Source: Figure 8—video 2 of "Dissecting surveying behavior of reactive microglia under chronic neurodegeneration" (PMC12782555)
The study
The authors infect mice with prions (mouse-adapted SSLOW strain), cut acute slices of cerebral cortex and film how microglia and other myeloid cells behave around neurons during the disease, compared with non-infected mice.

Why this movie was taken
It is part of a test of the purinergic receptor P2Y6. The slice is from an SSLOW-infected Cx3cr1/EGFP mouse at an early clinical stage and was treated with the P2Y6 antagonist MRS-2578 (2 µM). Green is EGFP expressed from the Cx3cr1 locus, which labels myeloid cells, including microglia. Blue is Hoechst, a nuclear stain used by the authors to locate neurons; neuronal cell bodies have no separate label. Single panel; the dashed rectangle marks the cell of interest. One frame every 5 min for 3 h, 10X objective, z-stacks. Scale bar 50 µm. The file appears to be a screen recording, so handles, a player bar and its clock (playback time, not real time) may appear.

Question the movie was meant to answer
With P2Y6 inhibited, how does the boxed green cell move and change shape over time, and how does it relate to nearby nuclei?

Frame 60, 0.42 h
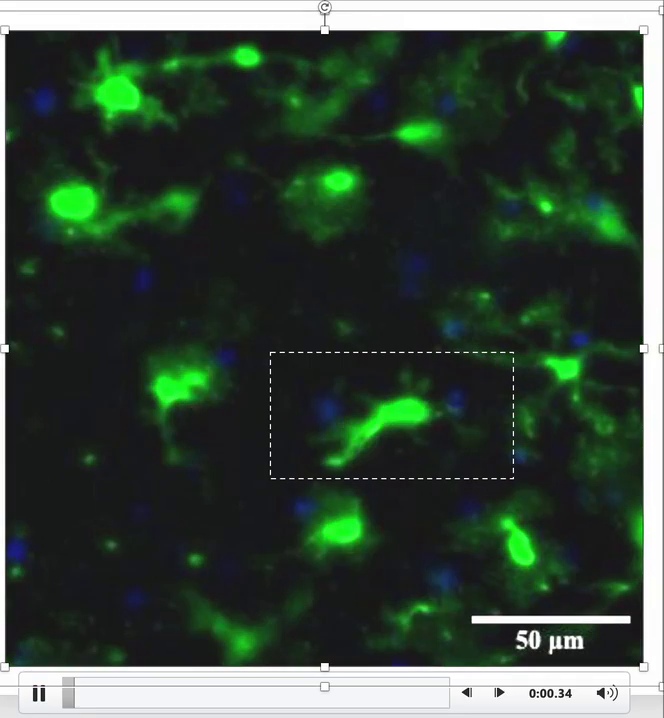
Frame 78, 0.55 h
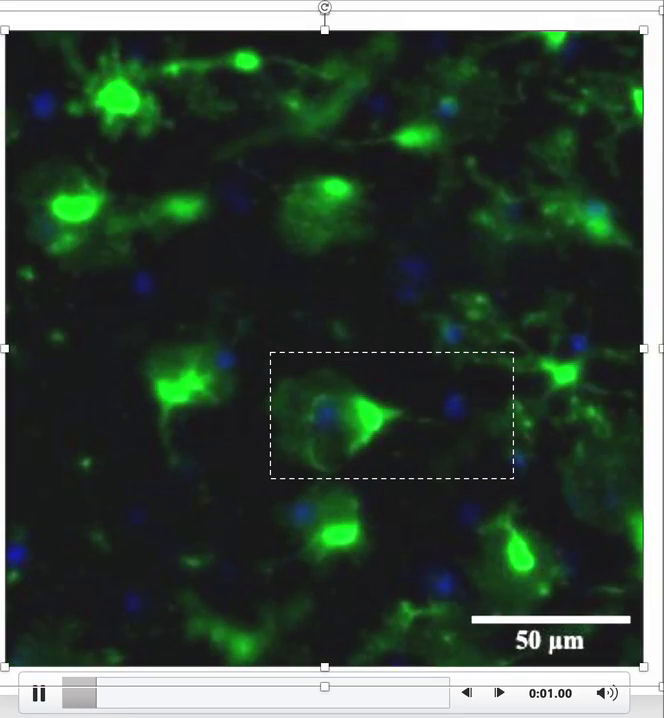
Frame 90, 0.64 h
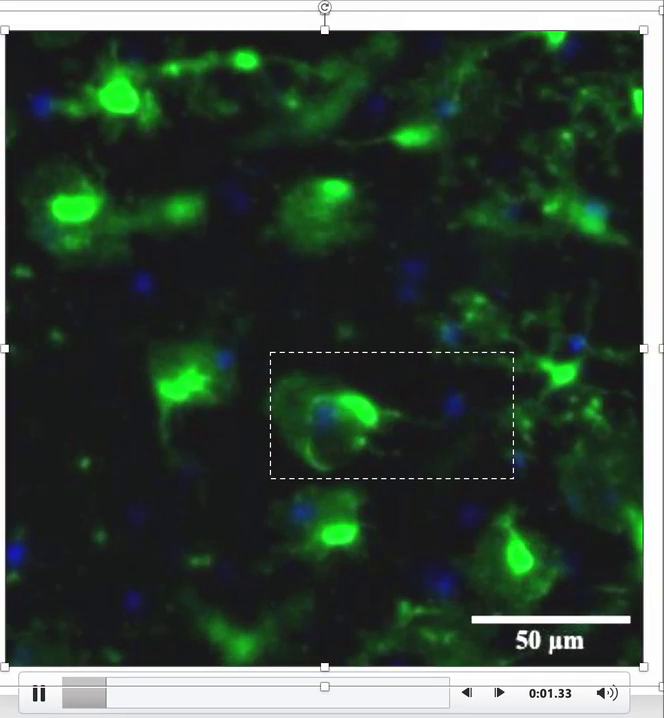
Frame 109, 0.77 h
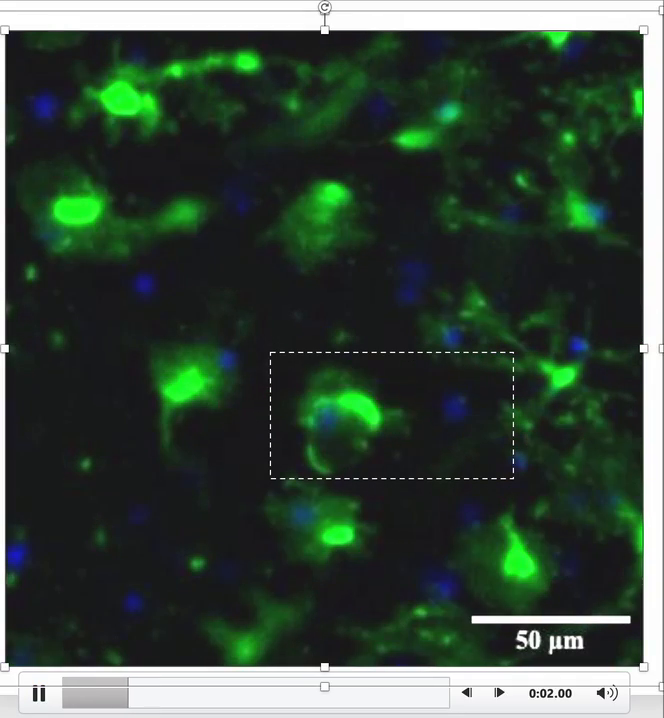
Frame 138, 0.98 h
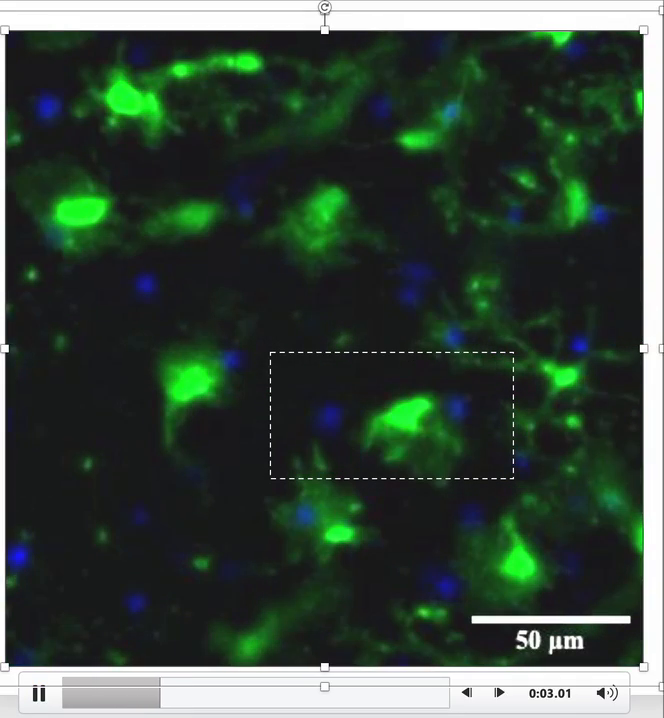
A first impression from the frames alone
One cell wraps a target, leaves, wraps a second target and returns to the first. Frames: the boxed cell bends around the second nucleus, crawls back to the first and briefly rings it, then returns to the second and builds a fuller ring. Both nuclei stay in place. It was already extending a looped process toward the second nucleus at the start. Inference: either the target keeps emitting a local cue, or the cell keeps a memory in the form of tethers, adhesion traces or a polarized cytoskeleton. With only two nearby candidates, chance shuttling is possible.

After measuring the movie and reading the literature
A brain immune cell shuttles between two targets
In a prion-infected brain slice, one immune cell wrapped one target, crawled about 20 µm to wrap a neighbour, let go of the first, and came back to wrap it again in nearly the same place, as the authors themselves show and describe.

What cannot be tested comes first: why the cell came back. There is one return, by one cell the authors chose, no cue reporter, no neuronal body label, and I measured no untreated infected movie. The movement itself is seen.

Reactive myeloid cells in prion-infected cortex crawl between neurons and cup their cell bodies. Here the soma goes from 8 µm to 27 µm from nucleus 2 and is back at 9 µm by 90 min, ringing nucleus 1 at about 70 min; the nuclei, 33.6 µm apart, do not move. It is one cell: one soma in 37 of 37 images. The only weak link, 75 to 80 min, is closed because the new soma lies wholly on the cell's previous footprint and total green is unchanged. Montage times are off, because the recording opens on a still image.

The second ring sits about 1 µm from the 30-min arc and about 2 µm from the 25-min arc. The simplest inference is that the cell refits the same stationary body. A visible tether is not supported: at 65 and 70 min none of the target outline exceeds even a low threshold, though 10X cannot exclude a thin one. In 2 of 2 moves to target 2, processes point there first, as the paper describes for other cells. A lasting cue and chance both remain open.

Returns from more than 10 µm were found in 1 of 9 cells here, 0 of 11 in the other drug movie and 0 of 12 in the non-infected one. Simulated walks rarely repeat it (0.1-1.4%), but the cell was selected, so this does not exclude chance. It also says nothing about P2Y6.

The event is in the source paper. Figure 8b shows this cell with 'bidirectional movement between two neuronal somas', and the text says cells were 'alternating between neighboring neuronal bodies'; the preprint agrees. Outside this group, the nearest opened result is repeated wrapping of a swollen axon by microglial processes, without soma migration.

What is left as new is small. Nucleus 2 sits mostly 5.5-6.2 µm off the centre of its 8 µm ring, whose middle has no blue; nucleus 1 is nearly central. An eccentric nucleus or projection would explain it as well as a misidentified target, and the comparison ring in another movie is too weak to help. Overall: a real event, already reported; its cause is undecided.

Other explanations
What set the direction (these can hold together with the best explanation):
1. Chance among two near targets, about 45%. For: 1 of 20 cells in the drug-treated movies, picked by the authors. Against: walks built from the cell's own steps give the 2-1-2 sequence in 1.2% (shuffled), 0.13% (resampled turns) and 1.4% (rotated blocks); not p values, because the steps come from the event.
2. Lasting local cue from target 2, about 40%. For: renewed contact at nearly the same outline, then held for about 100 min. Against: no cue reporter; one cell. Untested.
3. Memory by a visible tether or green trace, about 5%. Against: at 65 and 70 min (2 images) 0.00 of the target 2 ring exceeds even a low threshold of 35 (background 24), although controls reach 0.01-0.20. A thin or dim tether is below what 10X can exclude. The spur that the cell later keeps towards nucleus 1 was not followed by a return there. Internal polarity memory is untested.
Artefact rivals:
4. Two exchanged cells, below 3%: one soma in 37 of 37 images; weak 75-80 min step closed by footprint and equal total green.
5. Drift, focus or splice, below 2%: no drift, nuclei fixed.
6. The wrapped body is not the owner of the blue nucleus: see the novel case.

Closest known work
Nearest: PMC12782555 (source, opened): same cell, same event, shown and described. Left over are only measurements: near-identical ring position, empty outline at 65-70 min, off-centre nucleus 2.
PMC12157537 (its preprint, opened): same sentence and same caption.
PMC11601909 (opened): same group, fixed tissue; neurons partially encircled by microglial soma, no apoptotic markers, under 1% fully encircled; no live return in the passages read.
PMC13365027 (opened): aged microglia become mobile without more envelopment; no alternation described in the passages read.
PMC4916329 (opened): in slices a swollen axon is 'repeatedly wrapped' by microglial processes; re-engagement, but no soma migration.
PMC6855094 (opened): tau zebrafish; amoeboid, faster microglia; no return in the passages read.

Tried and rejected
Visible tether: none at 65-70 min even at a low threshold. Exchange of cells: rejected. Drift, repeats, splices: only the still opening and near-repeated last image. Random walks: not usable as significance. Ring centring in Figure 5-video 4: offset about 1.5-3 µm on fitted radii of 3-5 µm; scale approximate, some fits caught inner green, so weak; relative to radius this is not clearly different from target 2 and counts against leaning on the off-centre finding. Speed: 0.56 µm/min and about 100 µm path, above the plotted range of the MRS-2578 group in Figure 8a (about 0.42 and 62, read by eye). My saturated-soma centroid differs from their TrackMate detector, so no claim, though the other 7 listed cells gave 0.09-0.15 by the same code. The effect of P2Y6 on returning cannot be tested with this cell.

